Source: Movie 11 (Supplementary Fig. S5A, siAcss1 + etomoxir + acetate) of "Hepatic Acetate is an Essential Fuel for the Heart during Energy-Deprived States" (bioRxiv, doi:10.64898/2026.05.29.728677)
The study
The authors ask which circulating metabolites the heart can use when nutrients are scarce, using perfused mouse hearts, fasted mice and cultured primary cardiomyocytes. One focus is Acss1, the mitochondrial enzyme that converts acetate to acetyl-CoA.

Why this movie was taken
It is one condition in a set filming spontaneous beating of cultured cells. Primary cardiomyocytes from neonatal mice (postnatal day 1-3), enriched by pre-plating to remove fibroblasts, were treated with siRNA against Acss1. They were then kept for 24 h in energy-restricted medium (glucose-free, with 40 µM etomoxir to limit fatty acid use) supplemented with acetate. Single panel, transmitted light on an inverted microscope; no fluorescent marker. The printed clock runs from 00:00:00 to 00:00:15 (read as 15 s) over 128 frames. Scale bar 20 µm according to the figure legend.

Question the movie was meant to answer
Do these cells beat spontaneously under this condition, and if so, where in the field, how often and how regularly?

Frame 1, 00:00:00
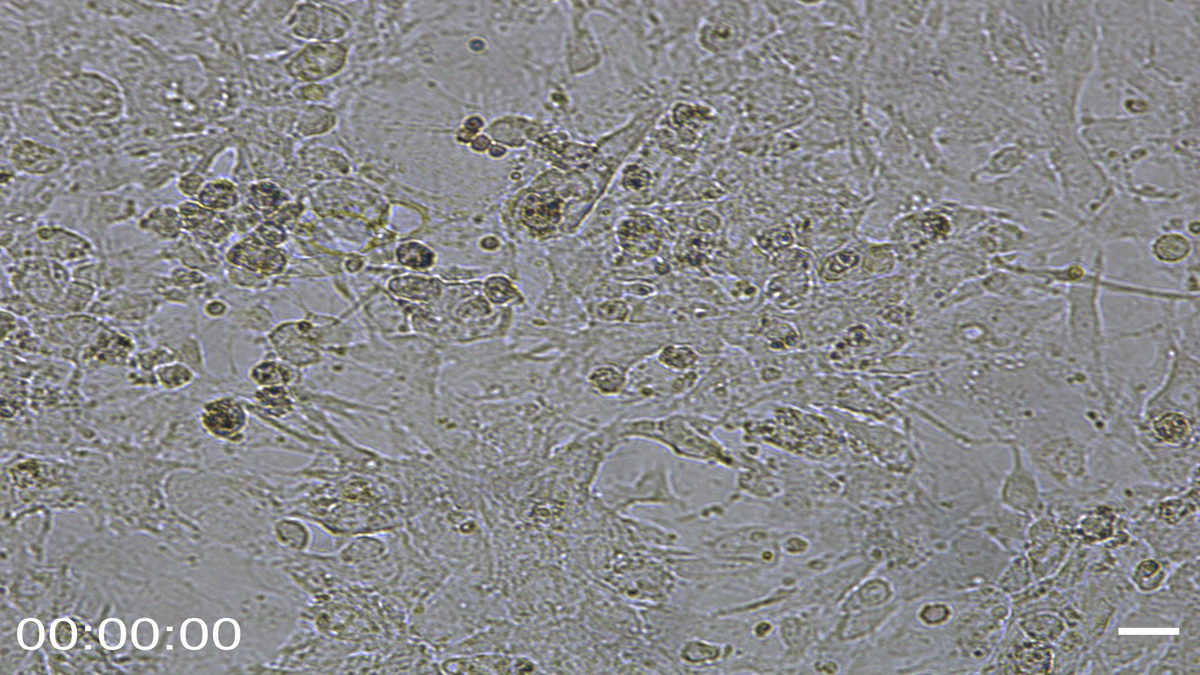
These neonatal mouse heart cells form a patchy, nearly continuous layer: thin, well-spread cells lie flat on the dish, slender processes run between neighbours, and clusters of rounded, granular cells sit on or among them. Without a marker, I can't assign each cell a type; pre-plating usually leaves some fibroblasts, so the broad, smooth cells could be either those or spread myocytes.

In cultured neonatal myocytes generally, spontaneous depolarisation opens calcium channels, calcium release from the sarcoplasmic reticulum drives actomyosin shortening, and gap junctions pass the beat to neighbours. Crossbridge cycling and the pumps that restore calcium and sodium both consume ATP, mostly mitochondrial. Here glucose is absent and etomoxir blocks CPT1, limiting long-chain fatty acid entry into mitochondria. Acetate could still feed the TCA cycle, but its activation inside mitochondria needs Acss1, which the siRNA targets. The test is whether enough ATP remains to beat; residual Acss1, amino acids or internal stores could still supply some.

After 24 h in this medium, many cells remain attached and spread, so the layer has not collapsed. The dark, granular rounded cells are probably stressed or dying, though poor initial attachment could look the same. One still frame cannot show whether any cell is beating.

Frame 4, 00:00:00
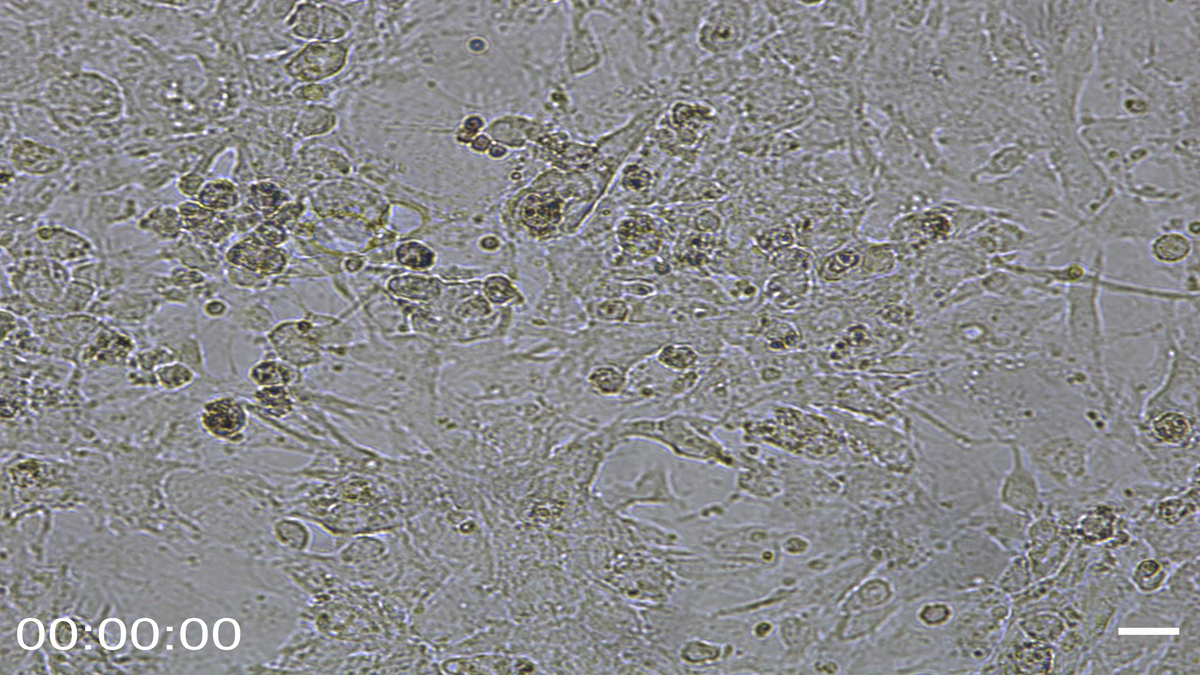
The cells stay mechanically quiet over this first third of a second (three frame steps at about 0.12 s each). No rounded cell, flat sheet or slender process shortens or is tugged by a neighbour, and the taut process beside the large granular cell, which should register a pull, holds its position.

This says little yet about whether fuel is limiting. Cultured neonatal mouse myocytes often pause for half a second or more between beats, so a healthy culture could look just as still in diastole. Equally, cells short of ATP, or simply lacking an active pacemaker cell, would look like this. The unchanged outlines do argue against a contraction under way anywhere in view, although very weak shortening in the thin, low-contrast cells could escape transmitted light. Only a longer stretch can separate a pause from arrest.

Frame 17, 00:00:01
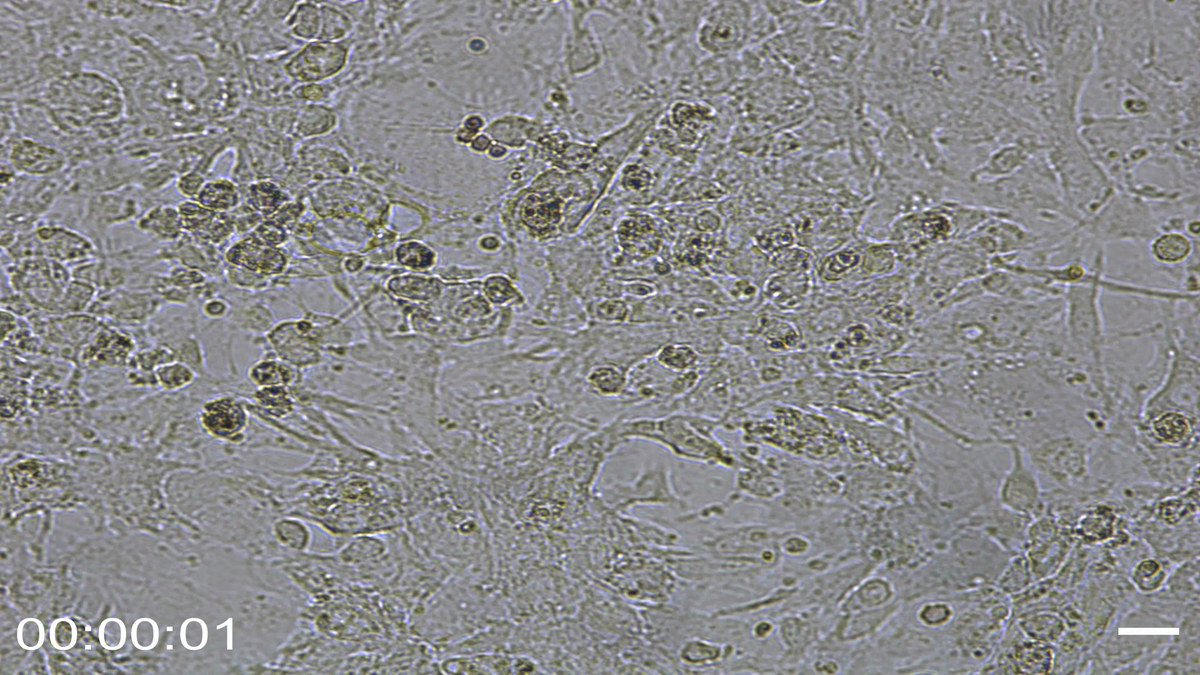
At least two cells twitch in this interval while the rest of the layer stays at rest. At about 0.7 s, a thinly spread cell at the field margin, beyond the dark rounded cells, draws its thin arm toward its granular body by roughly 0.5 µm and lets go again within about 0.3 s. The arm moves first and the body follows one or two moments later, so the contraction may travel along the cell. At about 1 s, the flat cell edged by the straight, taut process beside the large granular cell pulls in more weakly, its opposite margins closing by about 0.1 µm each.

A pull this fast and this reversible marks both as living cardiac myocytes, since fibroblasts move far more slowly. They still have ATP for crossbridges and enough stored calcium to trigger a twitch. No neighbour joins in, and the granular clusters and the processes by the dark rounded cells hold still, so neither twitch spreads as a coupled beat would. A fuel shortage after blocked acetate use could weaken pacemaking or coupling this way, but a patchy culture with few myocytes could too.

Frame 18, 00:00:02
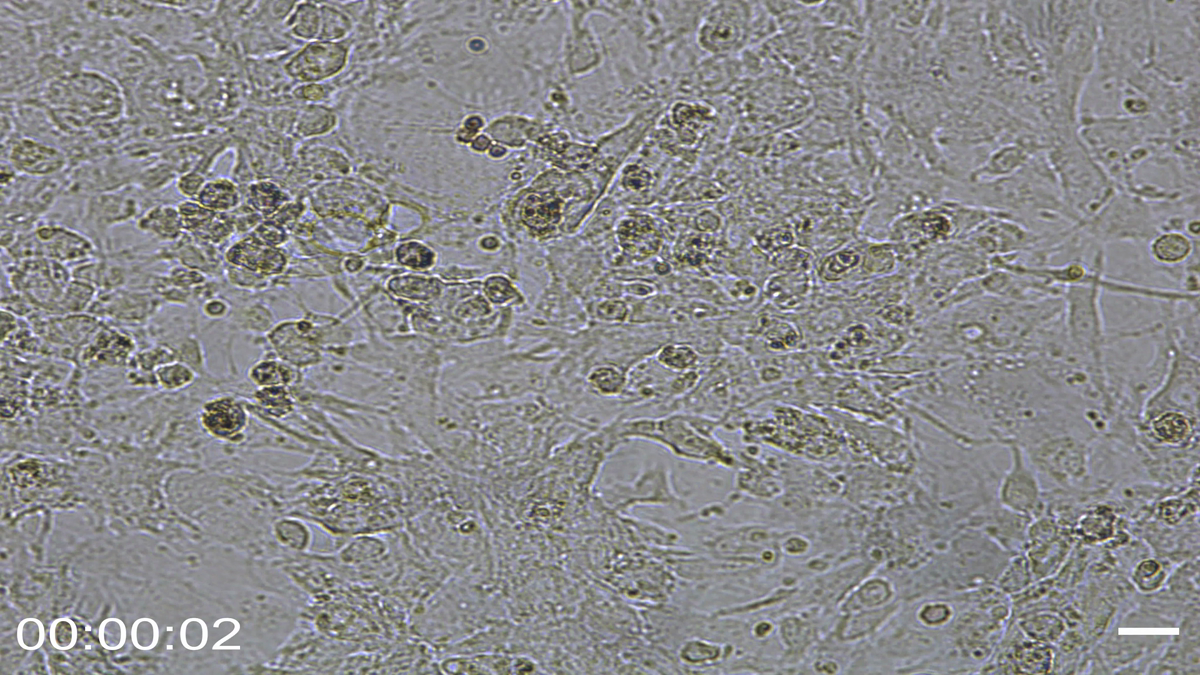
The cells show no contraction between these two moments, which lie only about 0.12 s apart even though the clock turns over from 1 to 2 s. The dark rounded cells, the processes anchored beside them and the thin sheet around them hold their positions, and both cells that twitched within the first second are back at rest length.

That return means calcium has been cleared from their cytosol and crossbridges have detached, both of which need ATP. A neonatal twitch lasts a few tenths of a second, so a full beat could hardly begin and end inside this gap, but such a short stretch says nothing about the rate. Whether blocked acetate use has silenced the other cells remains open.

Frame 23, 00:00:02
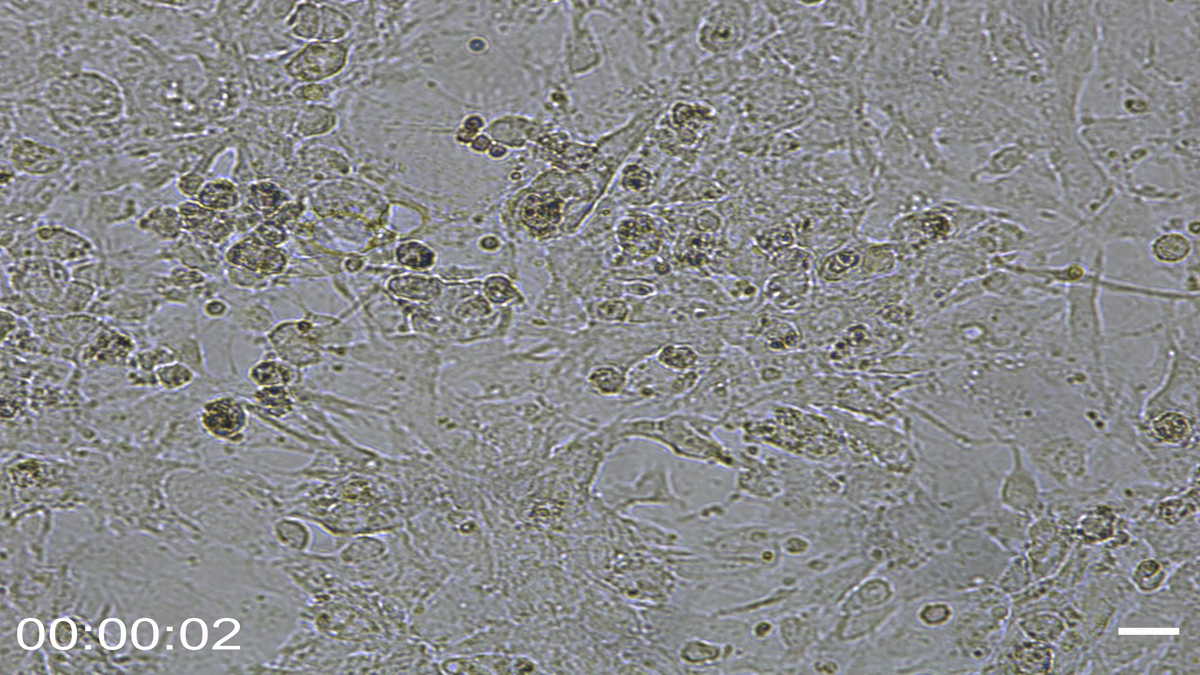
The cells stay at rest through this interval of roughly 0.6 s, with no twitch starting, peaking or relaxing anywhere in view. The pear-shaped cell and its long, bent process keep the same bend and attachment, and the taut strand with a rounded body on it is not pulled toward either end.

Moments every 0.12 s or so should catch at least part of a neonatal myocyte twitch, which typically lasts a few tenths of a second, so a beat here is unlikely unless it was very weak. The two cells that twitched in the first second have not fired again for more than a second, so each is either slow or irregular. The quiet gives no way to tell ATP shortage after loss of Acss1 from failed pacemaking or few viable myocytes.

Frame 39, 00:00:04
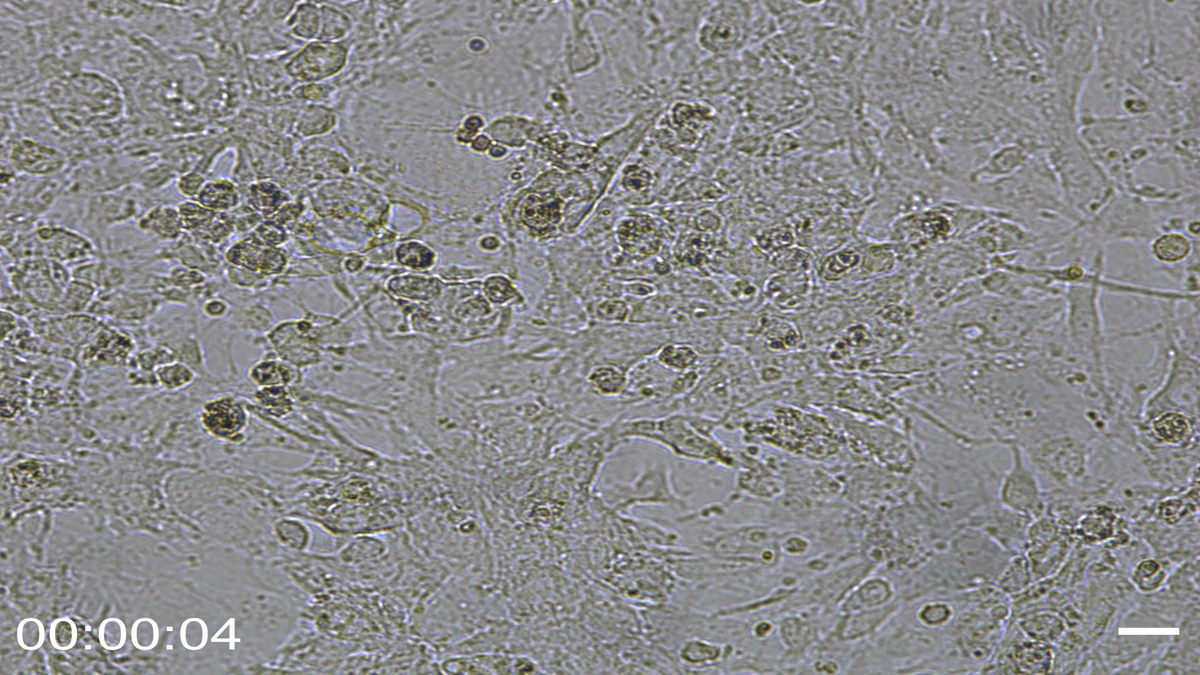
One more site twitches in this interval of about two seconds, at the margin opposite the first cell. At about 3 s, a rounded cell with a dense inner body and the thin sheet beside it are pulled toward the edge of the field by 0.3 to 0.5 µm. They hold for about 0.1 s and spring most of the way back in the next 0.1 s, with a small slow remainder, as stretched, attached cells do. The pull is largest at the edge, so the contracting myocyte probably lies there or just beyond, and the rounded cell is probably tugged passively.

The twitch stays within a few tens of micrometres. The granular cluster, the strands linking it to its neighbours and the rest of the spread layer keep their spacing. Isolated firing like this suggests cells still able to contract but not driven or coupled as one sheet. The clear, balloon-like cell beside the cluster does not enlarge; it may be swollen by failing ion pumps, but could equally be an old bleb or a loosely attached cell.

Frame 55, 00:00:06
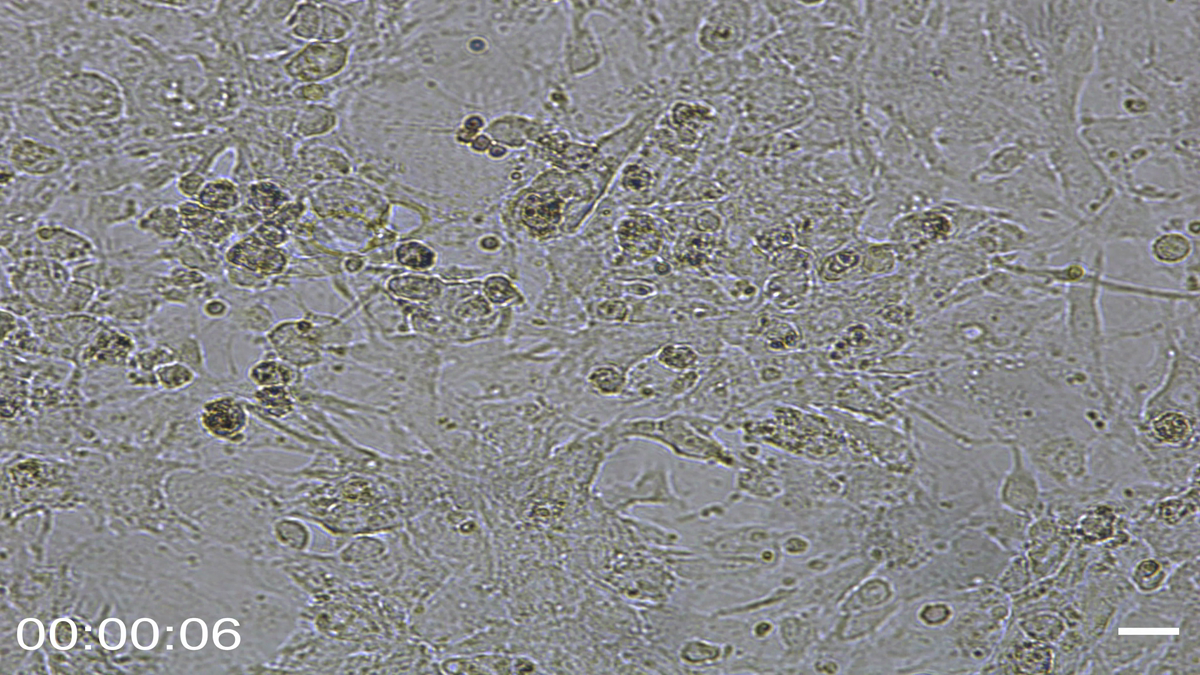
The weakly twitching flat cell beside the large granular cell fires again at about 5 s, roughly four seconds after its first twitch. Its outer margin and the lower end of its straight, taut process draw toward each other by about 0.1 to 0.2 µm and relax within about 0.2 s. A repeat in the same place and the same direction makes this a spontaneously active myocyte and not chance jitter. At about 6.1 s another patch at the field margin, near the first cell that twitched, shifts by about 0.2 µm for some 0.3 s. Its movement passes from one part of the patch to the next.

The two sites fire a second apart and neither recruits its neighbours; the dark rounded cells, nearby processes and spread layer keep their positions. So there are isolated, slow, weak contractions in an otherwise silent layer. Low ATP could do this by opening KATP channels, which hold the membrane near rest [PMC12035747], or by closing gap junctions, but motion alone cannot show which, or whether Acss1 loss is the reason.

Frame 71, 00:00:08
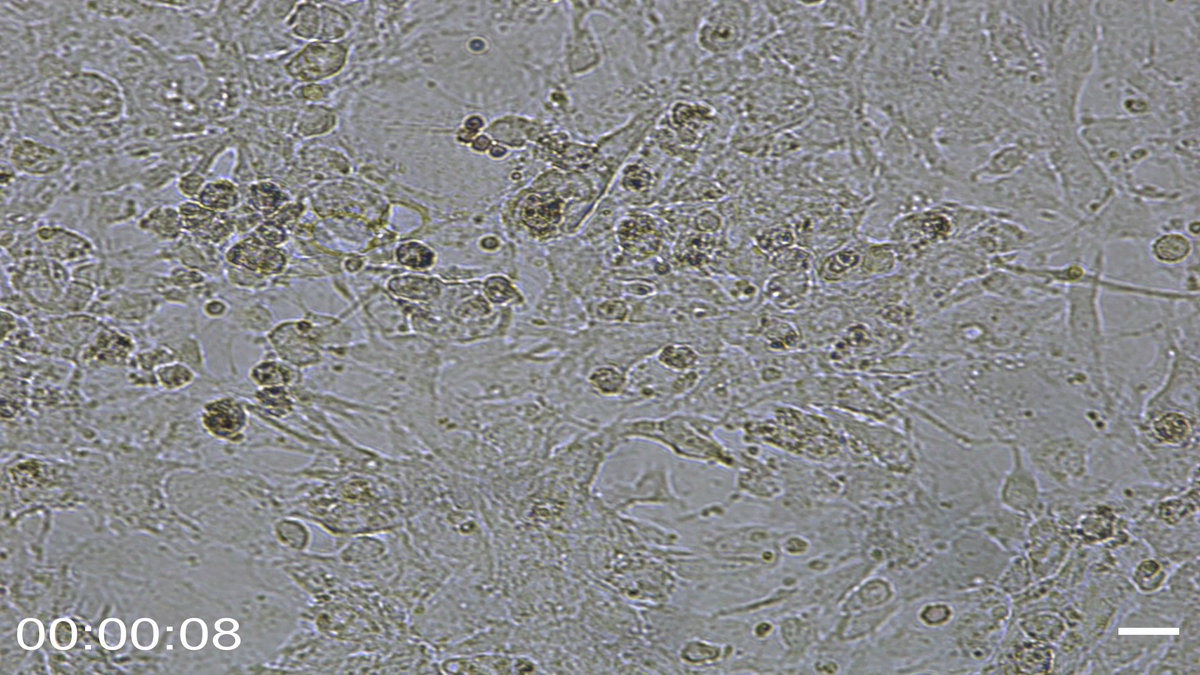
A further cell twitches once in this interval: at about 7.2 s, in the thin sheet on the near side of the large granular spread cell, two parts of one cell draw together by about 0.1 to 0.2 µm each, then recover within about 0.1 s. A fainter movement beside the pear-shaped cell at about 7.8 s lasts a single moment and may be another twitch, though I would not count it firmly.

The cells that contracted earlier stay at rest here, and the dark rounded cells, the straight processes beside them and the large granular cell keep their shape and spacing. Each active site therefore seems to keep its own time, as expected if myocytes fire from their own unstable membrane or calcium stores without a shared pacemaker. Limited fuel from blocked acetate use could reduce a culture to this state, but scattered myocytes separated by fibroblasts or dead cells would also beat independently.

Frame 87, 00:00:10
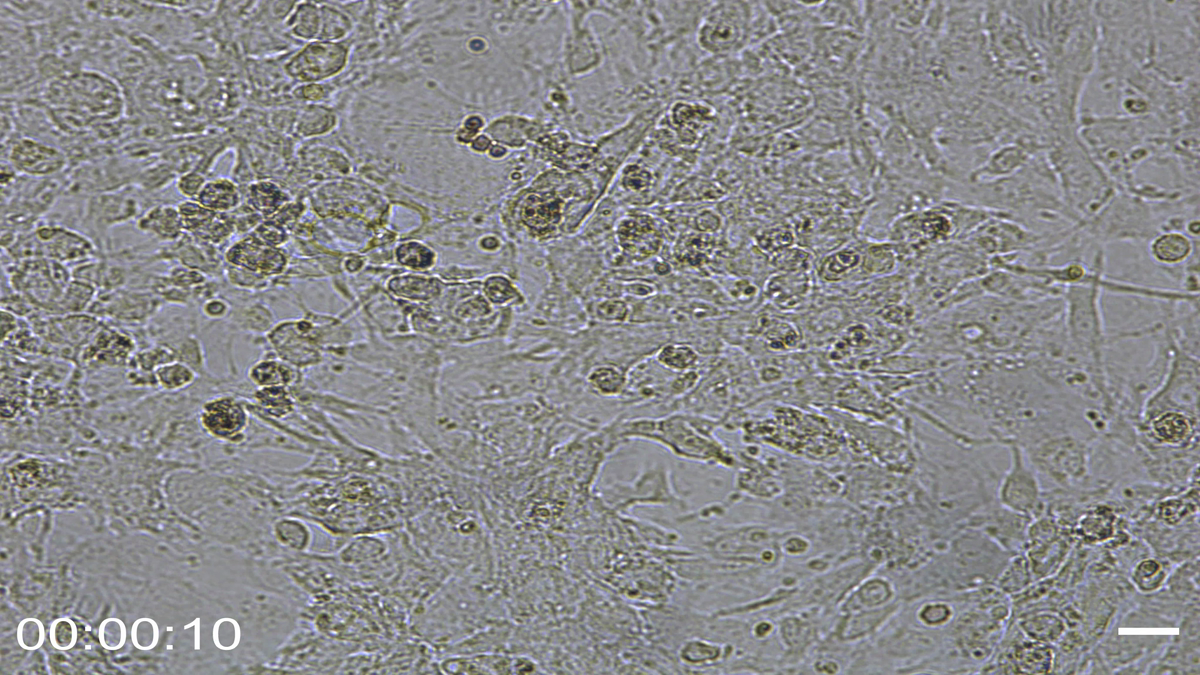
The flat cell beside the large granular cell twitches a third time at about 9.6 s, about 4.6 s after its second, again by no more than about 0.2 µm and for about 0.2 s. Its spacing so far, about 3.9 and then 4.6 s, suggests a slow local pacemaker of its own. The rest of the layer, including the dark rounded cells and the straight processes beside them, keeps its shape and spacing.

This cell shows that blocked acetate use has not stopped every myocyte; residual Acss1, amino acids or internal stores could supply it. Much of the rest may be silent for several reasons. Myocytes severely short of ATP can hypercontract and round up, then stay that way, so some compact granular cells could be remnants of a contracture completed during the preceding 24 h; dead or poorly attached cells would look similar. The other well-spread cells are not in that state, but if many are fibroblasts, their stillness says little about cardiac fuel use.

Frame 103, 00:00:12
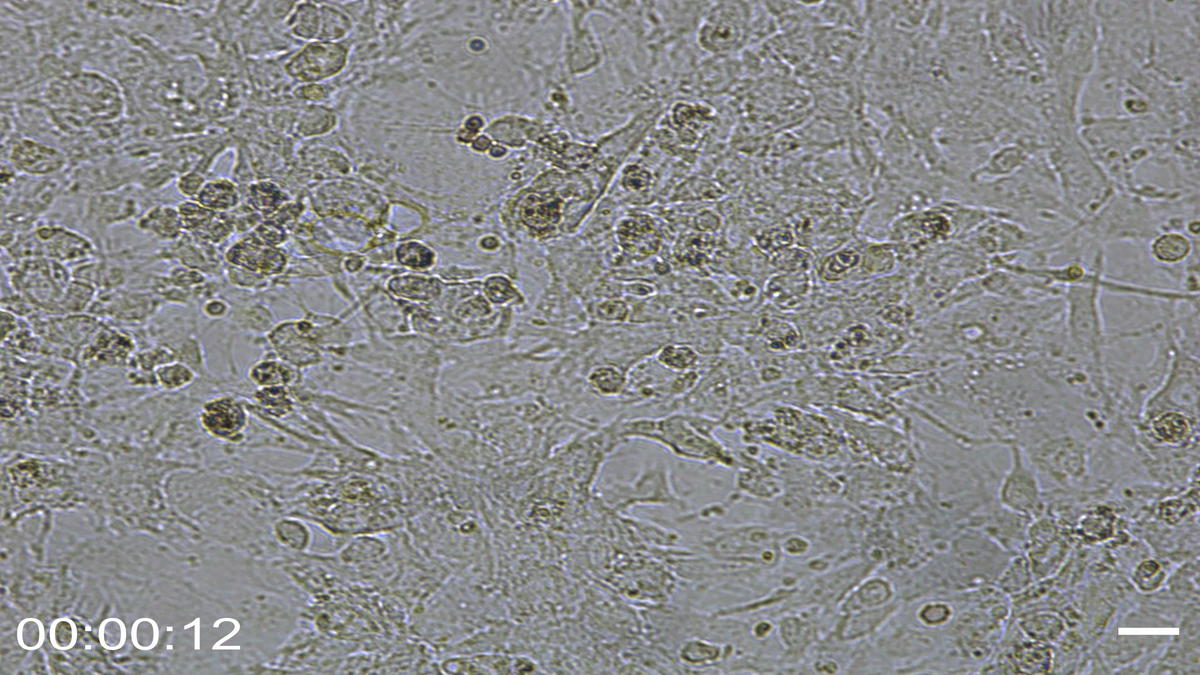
Another isolated cell twitches at about 12.1 s, in the thin layer beyond the far end of the flat, slowly beating cell. Its two sides move toward each other by about 0.2 µm and are almost back about 0.1 s later. Movement in opposite directions at once is what a shortening cell produces, and a shift of the dish could not. The dark rounded cells, the processes running from beside them and the other spread cells keep their shape and spacing.

Sustained, coordinated beating is absent, yet single cells keep firing. Stillness elsewhere does not prove electrical silence: a cell could depolarise or release small amounts of calcium without shortening enough to show in transmitted light. If acetate use is the limit, cytosolic Acss2 is unlikely to rescue it directly, because acetyl-CoA made in the cytosol does not readily cross into mitochondria for the TCA cycle. That makes loss of Acss1 a plausible bottleneck, but the movie shows neither knockdown efficiency nor ATP levels.

